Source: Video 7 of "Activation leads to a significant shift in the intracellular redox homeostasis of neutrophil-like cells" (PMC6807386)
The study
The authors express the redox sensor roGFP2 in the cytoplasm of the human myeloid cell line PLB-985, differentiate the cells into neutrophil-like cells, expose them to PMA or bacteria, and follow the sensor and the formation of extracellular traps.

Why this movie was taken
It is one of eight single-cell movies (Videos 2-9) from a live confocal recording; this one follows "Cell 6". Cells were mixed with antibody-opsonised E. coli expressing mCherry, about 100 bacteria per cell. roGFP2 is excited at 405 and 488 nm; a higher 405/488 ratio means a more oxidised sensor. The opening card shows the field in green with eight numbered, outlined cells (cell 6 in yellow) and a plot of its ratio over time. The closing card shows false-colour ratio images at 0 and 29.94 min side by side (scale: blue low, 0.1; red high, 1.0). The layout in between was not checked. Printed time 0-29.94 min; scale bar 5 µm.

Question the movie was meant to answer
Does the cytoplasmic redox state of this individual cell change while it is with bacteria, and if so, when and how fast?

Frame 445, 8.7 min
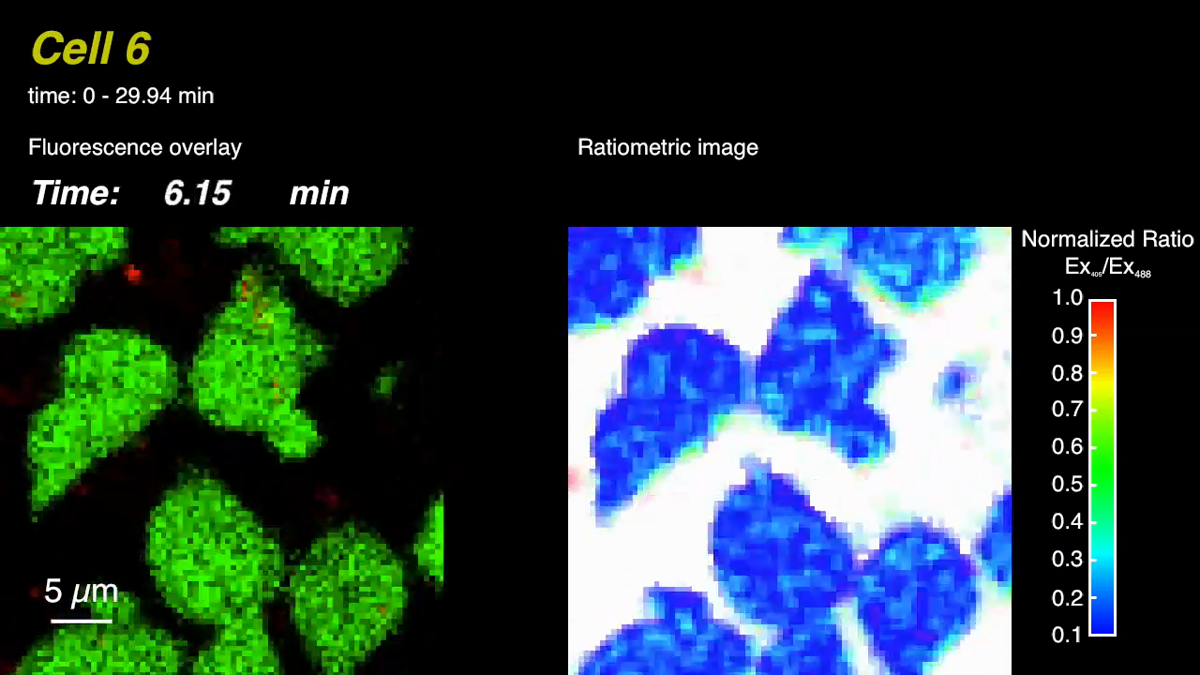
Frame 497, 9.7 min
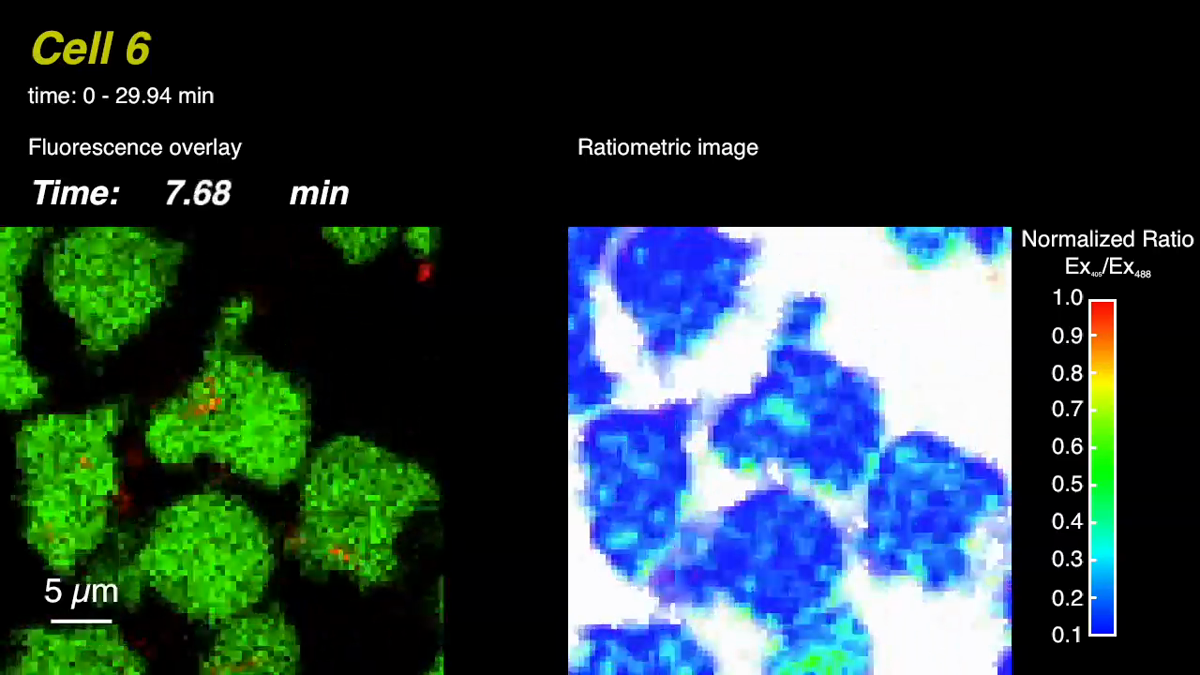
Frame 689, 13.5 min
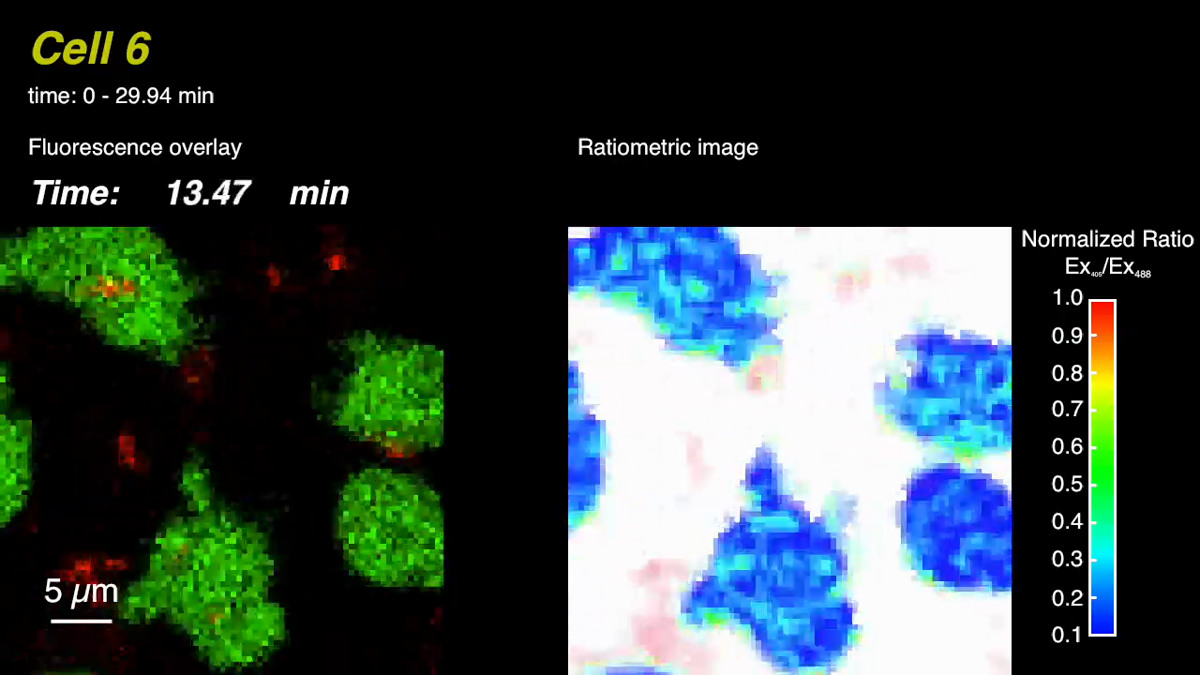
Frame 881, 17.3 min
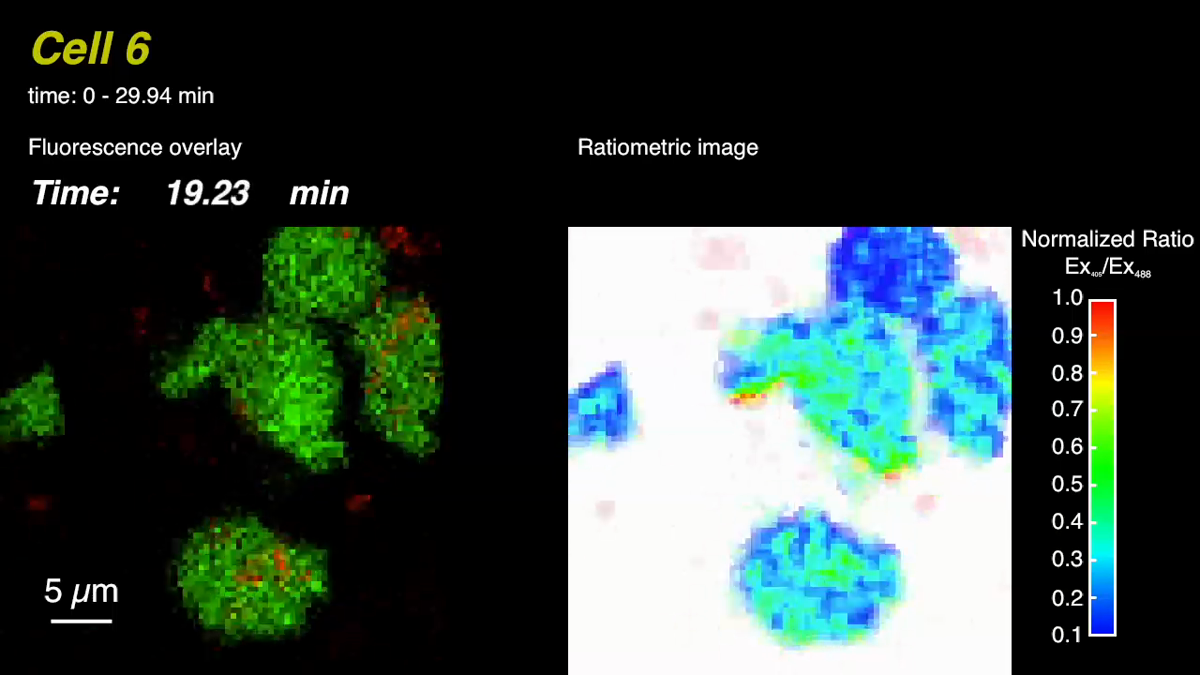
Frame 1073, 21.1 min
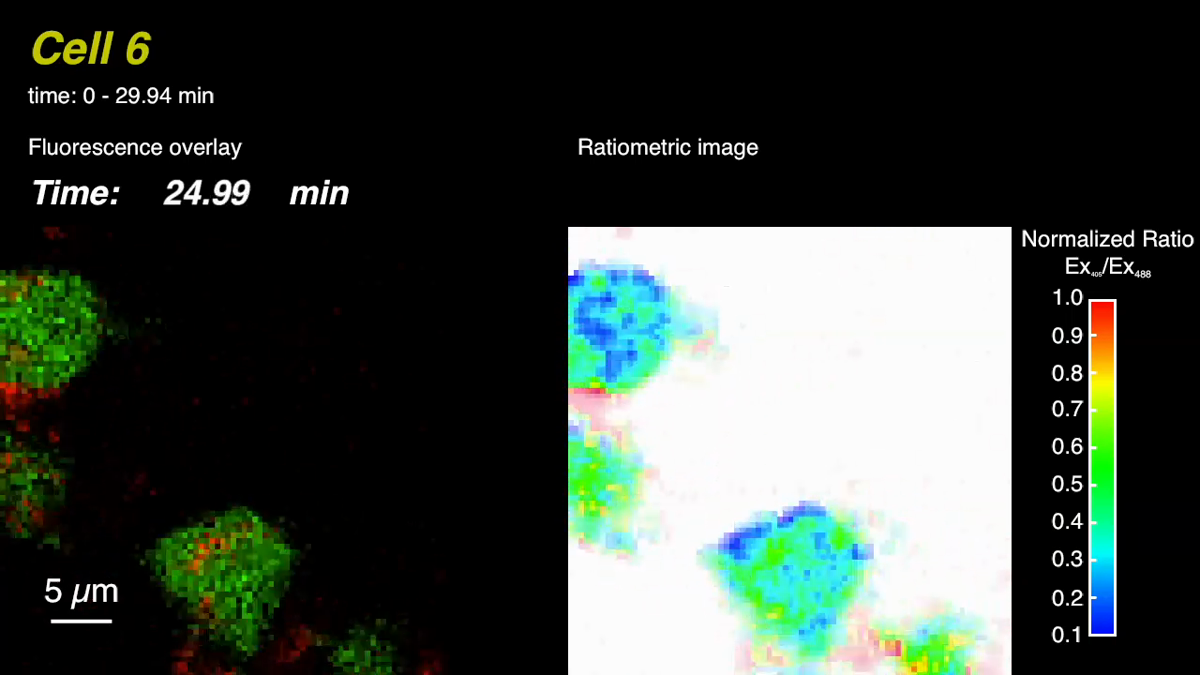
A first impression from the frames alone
Oxidation occurs as two climbs separated by a plateau of about 6 min. Frames and opening plot: the ratio leaves about 0.15 near printed 8-8.5 min, reaches about 0.3 by 16.5, stays near 0.28-0.31 until about 23, then climbs to about 0.45 by 26.4. The two climbs run at roughly 0.03-0.04 per min, which the single fitted rate of 0.014 per min hides. Established: cytosolic roGFP2 follows a balance between oxidants and NADPH-dependent reduction. Inference: a plateau well below full oxidation suggests a temporary new balance that is later tipped again. Separate phagocytic loads, delayed granule (myeloperoxidase) delivery or falling NADPH could each cause the second step.

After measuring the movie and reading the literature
One cell's oxidation slows, then climbs again
In one neutrophil-like cell among bacteria, the colour-coded images show the cytoplasm becoming more oxidised, halting for about six minutes and then climbing again, but the authors' own curve for that cell shows only a slowing, no other cell tested showed such a halt beyond chance, and the cause is unknown.

The movie follows a neutrophil-like cell whose cytoplasm becomes more oxidised among bacteria. The first reader saw two climbs separated by a plateau of about six minutes.

First, what went against it. The authors' own curve for this cell, printed on the opening card and as Fig. 4G, slows but keeps rising between 17 and 24 min (0.005 per min). On it a smooth curve fits as well as steps, and smooth curves with noise produce so slow a window in 146 to 341 of 1,000 simulations. No other cell gives independent support: 0 of 3 testable cells (1, 4 and 7) have a pause beyond chance. Cell 1's halt, which looks similar, is what levelling off would give.

What stands is one cell in one kind of record. In the ratio images, with bacterial pixels removed, the ratio leaves baseline at about 8 min, climbs to about 0.3 by 17 min, is flat until about 23 min, then climbs to about 0.43 by 26.4 min. Smooth curves with conservative noise gave no window as flat in 1,000 simulations each. Neighbours in the same frames behave differently, and cell 7 climbs through the pause, so a global change of laser or focus is unlikely. The two records may differ because the authors average a whole outline with its edges and bacteria; that is inference. The reader's rates also mixed two scales: on the plotted one the first climb equals the fitted 0.014 per min and only the short second climb is faster.

The cause is untested. Bacteria appear in the cell around the first climb, and a bacterial clump lies beside it before the second, which fits uptake in batches feeding a NOX2-driven, NADPH-buffered balance. But red signal grows during the pause without a gain in ratio, and in bacteria-free pixels ratio and red area are barely related (r 0.11 to 0.15). Shape and focal plane change at 22-23 min, just where the pause ends. Late myeloperoxidase is disfavoured: its inhibitor leaves the bulk curve unchanged (Fig. 5D). Falling NADPH cannot be tested here.

The paper plots the shoulder but fits one line and does not discuss pauses. The nearest other paper opened, PMC5839695, explains slow population curves by sequential uptake. What is new is small: a measured halt in one cell's image, of unknown cause. Separate 405 and 488 nm z-stacks for all eight cells would decide it.

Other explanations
(a) Focal-plane and shape change making a slow rise look flat (0.25, likely contributor). For: at 22-23 min red signal, upper ratio percentile and cell shape change together; the authors' whole-cell ROI shows a slow rise. Against: the bacteria-free pixels are flat from 17 min, before the dip.
(b) One smooth accelerating rise plus noise (0.2). For: not rejected on the authors' trace. Against: rejected on pixels, 0 of 1,000.
(c) Falling NADPH or loss of reducing power for the second step (0.1, compatible with uptake): untested.
(d) Delayed myeloperoxidase (0.02). Against: ABAH leaves the E. coli curve unchanged, though in bulk (Fig. 5D).
(e) Global laser or focus drift (0.05). For: cells 1 and 6 flatten at overlapping clock times, and smoothed slopes correlate positively (r 0.09-0.90; few independent points, shared trend). Against: detrended r -0.54 to 0.34, the neighbours, cell 7.
(f) Identity swap: unlikely; followed by eye through 22-24 min, although small green fragments touch the cell at about 23 min and could add area.

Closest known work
PMC6807386 (source, opened): same cell and trace; shoulder plotted, not discussed. Nearest other paper, PMC5839695 (opened, passages): same group; roGFP2-type probes inside E. coli oxidise within seconds of uptake and the slow population curve reflects sequential uptake; the probe is in the bacterium, not the host cytosol. PMC8353492 (opened, passages): Rac-driven NOX2 autoactivation gives a slow, then accelerating burst; fits a smooth accelerating rise (rival b) as well. PMC12444860 (opened, passages): PI3K pulses on about 12% of neutrophil phagosomes; no cytosolic redox record. PMC10069903 (abstract only): biphasic roGFP2-Orp1 oxidation in Arabidopsis at 1 and 6 h. Left as new: only a measured halt in one cell's ratio image, within a trace already plotted.

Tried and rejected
My first report counted cell 1 as a clear repeat; the added test shows it is explained by levelling off, so it is withdrawn. Frozen frames: none among those sampled. Bacterial pixels creating the steps: steps remain without them, although the red area does raise the all-pixel ratio (r 0.48). Display scaling changes slopes, not order. Bleaching: green falls from about 195 to 83, but dim neighbours stay low-ratio. Cell 2's digitised trace is contaminated by the fit line; my tracker lost cell 7 late, so only data to 23.3 min were used. The digitised traces are column averages with 61 or fewer points after thinning for cell 6, so they have low power. The choice of the 17-22.9 min window was made after seeing the data; the simulations scan all windows from 12 to 27 min to allow for this.

